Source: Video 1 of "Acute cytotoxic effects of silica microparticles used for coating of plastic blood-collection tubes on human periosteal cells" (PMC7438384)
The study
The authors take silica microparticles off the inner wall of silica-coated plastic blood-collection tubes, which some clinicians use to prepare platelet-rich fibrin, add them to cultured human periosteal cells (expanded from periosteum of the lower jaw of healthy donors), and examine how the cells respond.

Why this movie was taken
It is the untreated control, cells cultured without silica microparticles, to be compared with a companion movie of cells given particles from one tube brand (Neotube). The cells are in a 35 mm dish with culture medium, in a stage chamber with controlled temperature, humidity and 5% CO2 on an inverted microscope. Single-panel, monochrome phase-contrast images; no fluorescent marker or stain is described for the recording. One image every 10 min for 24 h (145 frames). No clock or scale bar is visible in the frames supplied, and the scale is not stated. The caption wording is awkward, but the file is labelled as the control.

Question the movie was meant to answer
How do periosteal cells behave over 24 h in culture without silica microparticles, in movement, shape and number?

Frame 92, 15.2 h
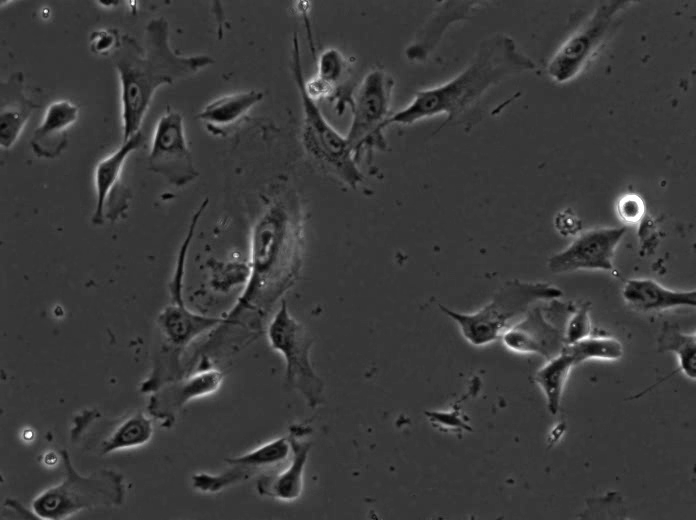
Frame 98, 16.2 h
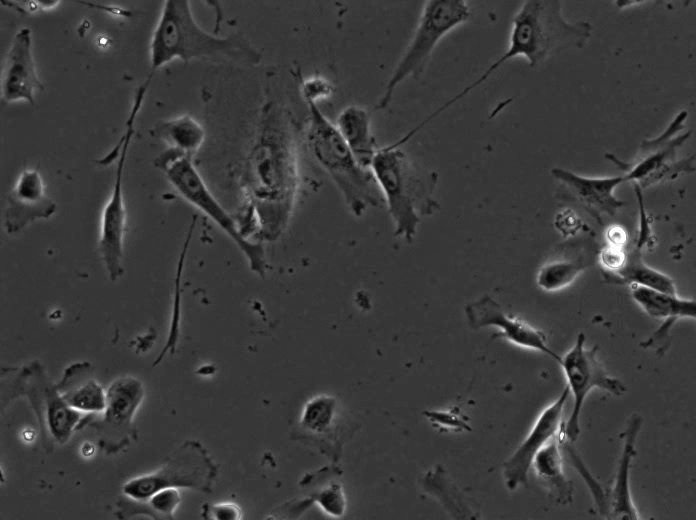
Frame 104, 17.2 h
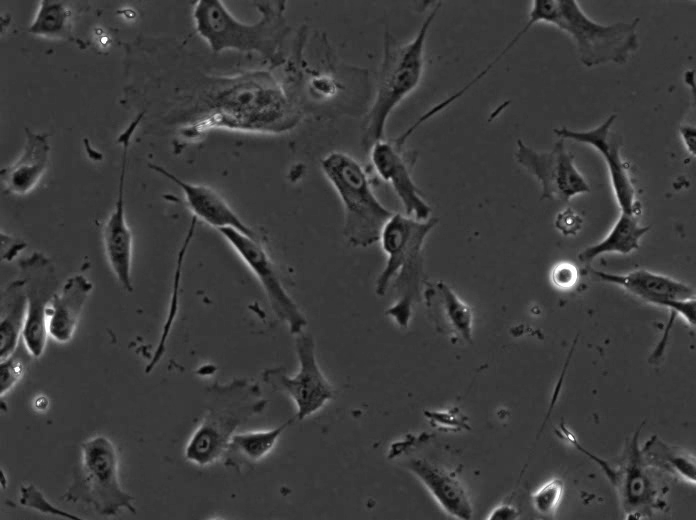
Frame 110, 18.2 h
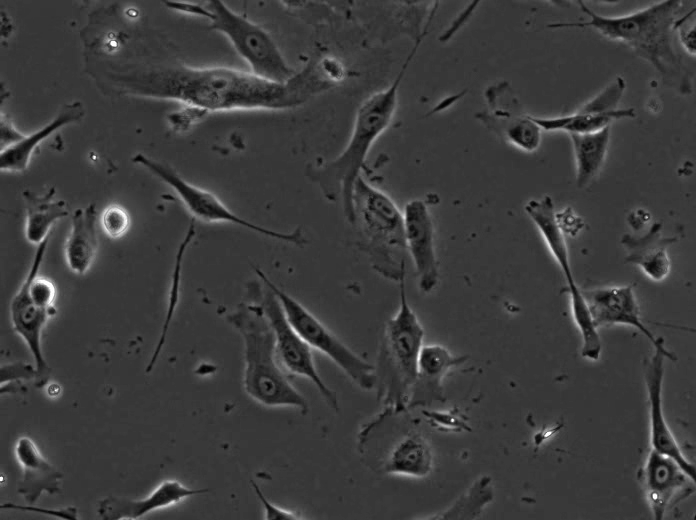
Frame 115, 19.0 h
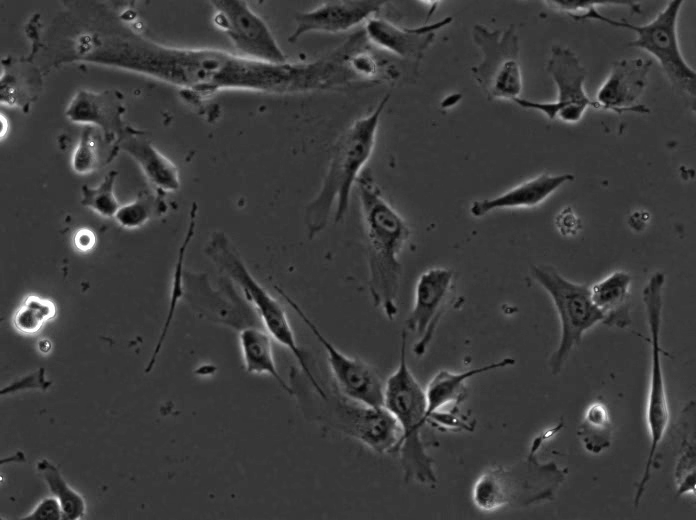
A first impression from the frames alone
The very flat cell picks up a stationary patch of residue and carries it away, perhaps internalising it. A granular patch stays in place from 13.7 to about 15.7 h. The flat cell lies against it from 15.0 h. It becomes a bright wedge at the cell's margin by 16.2 h, and at 17.0-17.7 h granular and refractile material travels upward with the cell. By 18.5-19.2 h short bright striped or rod-like structures lie within the cell outline near the nucleus. This looks like scavenging of cell remnants. The notes mention residue but not its removal. Fibroblastic cells are known to be capable of phagocytosis; uptake here, rather than dragging on the surface, is inference. It would give a baseline for the handling of silica, and it puts rod-like refractile objects in a dish without added silica.

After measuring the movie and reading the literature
Control cell drags leftover debris; swallowing not shown
In a dish without added silica, one very flat periosteal cell carried each of the three pieces of debris followed here, but none of the three was shown to be swallowed: one came out on the cell's far side, one was carried along the cell to its margin, and one was lost from view.

What cannot be tested comes first. The movie is one plane of phase contrast, so it cannot show whether material is inside a cell, and it cannot identify 'rods' chemically. The claim kept here is narrower: one very flat control cell carried 3 of 3 pieces of debris that I followed, and 0 of 3 were shown to be swallowed.

The first piece is the reported granular clump. It lies almost still at f84-90, is pulled out of shape once the cell edge arrives at about f91-92, and leaves its site by f98. It travels about 175 px while the field is steady and a dark rod nearby stays put. From f99 to f115 it hangs mostly outside the cell, at its rim. It then disappears at f116 with a short-lived flare beside the nucleus. This could be uptake, or the cell body covering it.

The second piece, a bright bead, had already been left behind by another cell. It enters the flat cell's outline at f111-113 and emerges on the opposite side, free at f118-120. The third, a bead cluster, is reached by the thin cell sheet and carried left to the cell margin by f118-124. The bead suits carriage on a surface; its behaviour need not be the clump's.

Several results point the other way or limit the claim. A star-like remnant stayed in place through at least four close cell contacts, and when a flat cell covered it, so pick-up is not general. The clump had moved and changed shape before contact, and another granular body trails the cell with no visible link, which dragging does not explain. Many small control specks shift from frame to frame. The stripe measurement on the 'rods' also fires on an ordinary bright spot, so calling them halo flares is inference, based mainly on their brief appearance.

The silica movie shows cells carrying particles, with examples moved or overrun and then left. The authors call silica-treated cells 'carriers' but say of controls only that they migrated and divided. All five figures were opened and none shows this episode. Stromal cells are known to engulf dying cells. What is left as new is one control cell carrying debris: a caution that carriage alone does not mark silica treatment. I give surface dragging 70%, late uptake 20%, and a motile fragment 10%.

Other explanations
A. Late uptake of the clump at f116-118: flare beside the nucleus and no recovery outside. Against: no vacuole with granular content seen afterwards, 0 of 3 objects shown inside, one plane only. About 20%.
B. The clump is a motile anucleate fragment or small live cell moving with the flat cell: it changed shape and place before contact, and another granular body trails the cell without visible contact from about f106 to f130 (by eye; the automatic track failed). Dragging does not explain that body. About 10% as main cause.
C. Drift, splice or repeated frames: excluded.
D. Rods are stray silica: unlikely, since they show only in isolated frames while silica in the companion movie stays bright beside the nucleus over f110-130; composition untestable.
E. Granular material at the upper edge at f123-131 is the clump released: it coincides with another cell's tail; cannot tell.

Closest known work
Nearest: PMC7438384, the source paper (opened): same cells carrying silica. Left as new: one control cell carrying non-added debris.
PMC10349065 (opened at passages): bone-marrow stromal cells, including human, engulf dying neutrophils, with cytometry, confocal video and z-stack. Same class of ability; differs in cell source, target and in proving uptake, which this movie does not.
PMC5712531 (opened at one passage): fibroblasts long known to engulf apoptotic cells.
PMC10431708 (opened at passages): cancer cells pinch and take up membranous tracks left by fibroblasts; small tubules, not a large clump.
PMC9926842 and PMC7617726 (abstract openings only): migrasomes of stromal cells and their uptake.
Searches on surface carriage and periosteal phagocytosis gave no direct match; title/abstract search only.

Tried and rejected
Clump template tracking failed after f90 because of shape change; the first automatic bead track was lost after f99, replaced by hand seeds with local maxima. Star remnant as a numerical static control: match 0.43-0.49 at nearly fixed position; replaced by the dark rod and by viewing. Trailing-body tracker jumped to the cell edge. Dark-pixel counts did not support removal cleanly: 279-287 with the clump at f86-90 but still 120-196 at f98-104 from specks and other cells. Stripe measure not specific. Speck persistence (0.06-0.19 control, 0.25-0.55 silica, null 0-0.03): many control specks move or change, which weakens any claim that only contact with a cell moves debris, though segmentation and small frame shifts confound it. Silica in-place matching (1 of 45 after f130, 32 of 45 lost by f60) does not separate pick-up from being covered.

